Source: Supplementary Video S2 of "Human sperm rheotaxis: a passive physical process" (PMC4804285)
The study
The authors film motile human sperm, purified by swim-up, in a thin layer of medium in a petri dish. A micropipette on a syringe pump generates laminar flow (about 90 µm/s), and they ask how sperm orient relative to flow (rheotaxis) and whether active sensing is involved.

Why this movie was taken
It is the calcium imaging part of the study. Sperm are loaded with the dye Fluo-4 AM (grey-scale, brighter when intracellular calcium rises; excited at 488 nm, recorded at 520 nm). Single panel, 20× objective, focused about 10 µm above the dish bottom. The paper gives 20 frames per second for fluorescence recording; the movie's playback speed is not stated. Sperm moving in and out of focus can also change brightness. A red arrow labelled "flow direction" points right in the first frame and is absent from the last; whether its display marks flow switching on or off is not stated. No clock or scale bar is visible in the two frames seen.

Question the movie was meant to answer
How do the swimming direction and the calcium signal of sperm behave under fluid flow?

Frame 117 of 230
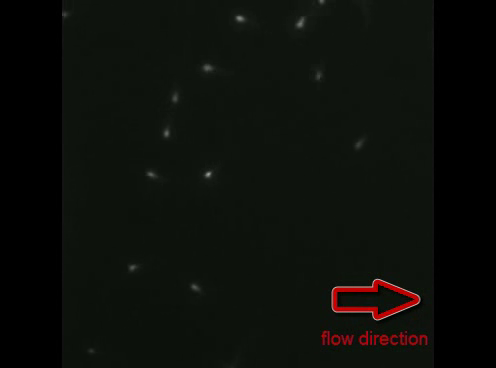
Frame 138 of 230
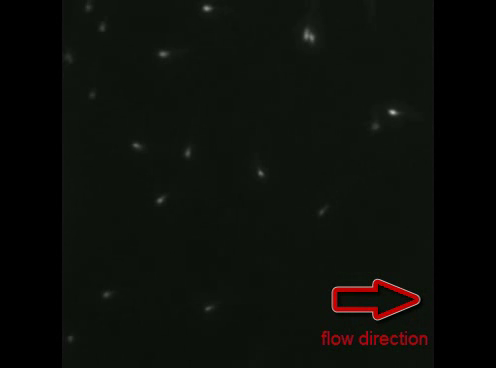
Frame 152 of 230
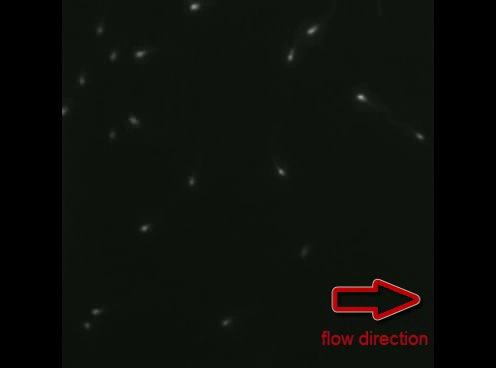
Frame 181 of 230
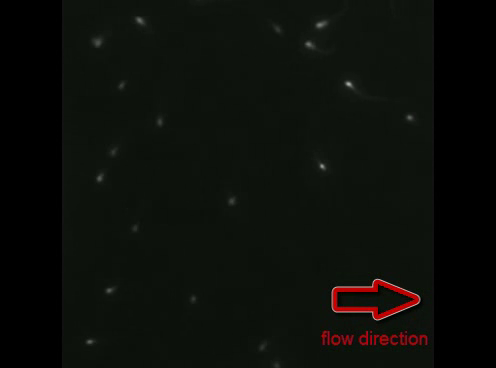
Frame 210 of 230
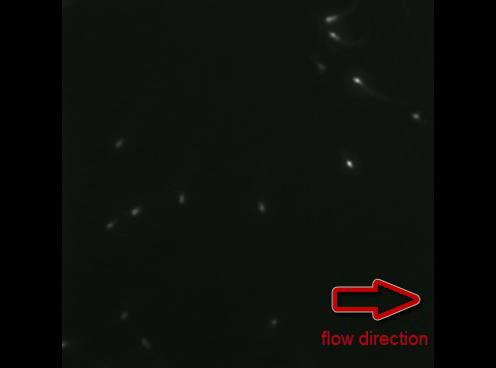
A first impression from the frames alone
Several of the clearest head swings occur when, or after, a sperm loses its own headway. Seen: the bright inlet-side cell tilts upstream just as crossing stops. One of the top pair swings quickly at about the time it stalls. A mid-field sperm crosses steadily until about frame 151, then mostly drifts downstream with little lateral motion, yet its head swings through perpendicular to point upstream late on. The background compares sensing with rheotaxis but does not describe turning without thrust. Inference: if the beat really is weak, these cells are an internal control in which flow torque alone reorients the body. That supports passive alignment more strongly than the missing head calcium signal does. It also warns that head angle over-counts rheotaxis.

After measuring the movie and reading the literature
Some sperm heads swing as tails stop
In this calcium movie at least three sperm clearly stop beating in the flow, but only two of six stalled sperm swing their heads sharply as they stall, and frozen sperm turn toward upstream no more often than away (two each), so the movie does not show that flow alone steers sperm.

Human sperm turn into a current while swimming. The first reader saw sperm in this calcium movie swing their heads as they lost headway, and proposed that flow alone was turning cells with weak tails. The decisive tests, full tail imaging and immotile sperm in the same flow, cannot be run here.

Loss of headway is real in six followed cells. In three of them the base of the tail could be scored before and after, and it stops: steps of 13, 15 and 10 degrees between images fall to 0. A fourth has a fixed curved tail afterwards, without a before-score. The mid-field cell and one inlet-side cell could not be scored.

A sharp swing at the stall occurs in only two of six: the inlet cell at f106-107 and one of the top pair at f153-154, each about 70 degrees in one image step with no skipped time. The top pair overlap just before, so that case is less secure. Two other cells stalled without such a swing; the mid-field cell rocks and ends about 50 degrees off upstream.

Alignment by flow is not supported. The inlet cell swings back 87 degrees and faces downstream for about 90 frames. Later, frozen cells rotate slowly, two toward upstream and two away. In flow-free Video S4 one sperm rotates through about 130 degrees while slowing to arrest; two others shift by amounts within their earlier wobble. In bright-field Video S1 the one sperm tracked turns about 90 degrees with its tail moving throughout.

One result speaks against my own reading. The inlet cell's 87-degree return took about 11 frames after its tail had frozen, so a still body can turn quickly here, by tumbling, tilting or brief renewed beating. I therefore give only even odds that the sharp swings are the last tail bend.

Why beats stop is untested. Slow cells are absent in 44 cell-windows over the first 80 frames and reach 8 of 14 by f201-220, partly because they stay in view. Arrest was measured in both fluorescence movies, but the bright-field comparison is one tracked cell and eight stills. Light is a suspect; yet S4 sperm were drugged and some sperm swam on for 100-150 frames.

The paper does not mention arrest in what I read; Figure 1 and Figure S1 were read only as captions. Its model needs a beating tail, as does related work. What remains is a caution: head angle in fluorescence records can include sperm that have stopped beating.

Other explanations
(a) Flow torque alone aligns non-beating sperm (first reader). For: T2, A late and 40 rotate toward upstream, and A's 87 deg turn shows a frozen body can turn fast. Against: that fast turn went to downstream; frozen cells split 2 toward, 2 away; B rocks. Flow turning a frozen body at all (tumbling): about 30%. Flow aligning it upstream: about 12%.
(b) Headway cancelled by flow with thrust continuing. For: S1's head is nearly stationary at f81-140 while beating. Against in S2: static tail bases in R, A, T2, and other upstream cells advance at -1 to -1.8 px/frame. About 5% for those three, about 35% for B and 40.
(c) Sticking to the dish. For: stalled cells drift slowly and A decelerates. Against: all still drift. About 20%.
(d) Tracking swap, splice or frame skip. A: raw crops show one continuous cell, normal displacement: about 3%. T1: overlap with T2 just before: about 15%.
(e) Depth tilt seen as an in-plane swing. For: A brightens from about 90 to 167 at f123-126 just before its second swing. About 30% for that swing.
(f) Chance pairing of swings with stalls. Two fast swings only; no base rate of swings in swimming cells was obtained. About 20%.

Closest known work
Nearest opened: PMC4804285 (source): turning with an unchanged beat; no arrested cells described.
PMC5362262 (opened by passages): states, citing Miki & Clapham 2013, that rheotactic turning depends on flagellar rolling; mouse sperm with an inflexible proximal flagellum mostly fail to reorient and are swept away. Same: impaired beat under flow. Differs: mutant mouse sperm still motile.
PMC4031982 (opened by passages): the conical beat envelope holds sperm at the surface and the flow gradient turns the head upstream. Same: passive torque. Differs: beating cells; searching 'dead' and 'immotile' returned no passage about them.
Abstract only, not opened: PMC8387022 (rolling regulates navigation), PMC8718804 (blue light alters PC3 cell motility).
Left as new: only the description that three sperm in this published movie freeze, and that two stalled cells swing as they stall. No paper on light-induced arrest of human sperm was found; that is not proof of absence.

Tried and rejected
Playback slowdown as the cause of stalling: rejected; non-stalled cells keep about 2.4 px/frame at f201-220. Sudden flow onset near f130 (median vx changes sign): not supported, cell 31 runs straight through f85-186; turnover of cells is an inferred cause. Residence-time threshold: swim-first cells met the criterion 35-98 frames after first detection, others swam 100-150 without stalling. Speed-based onset for A (f143) disagrees with its tail freeze (about f107), because its drift exceeded the assumed flow; the assumed uniform flow is therefore crude. Tail scores of T1/T2 after about f180 discarded (neighbour head). S4 tracks 8 and 12 have unusable axis traces. S1 tracking missed the head at f1; used from f21. My earlier wording 'four frozen cells before and after', 'arrested bodies always turn slowly' and '45-60 deg shifts in S4' was too strong and is narrowed here.

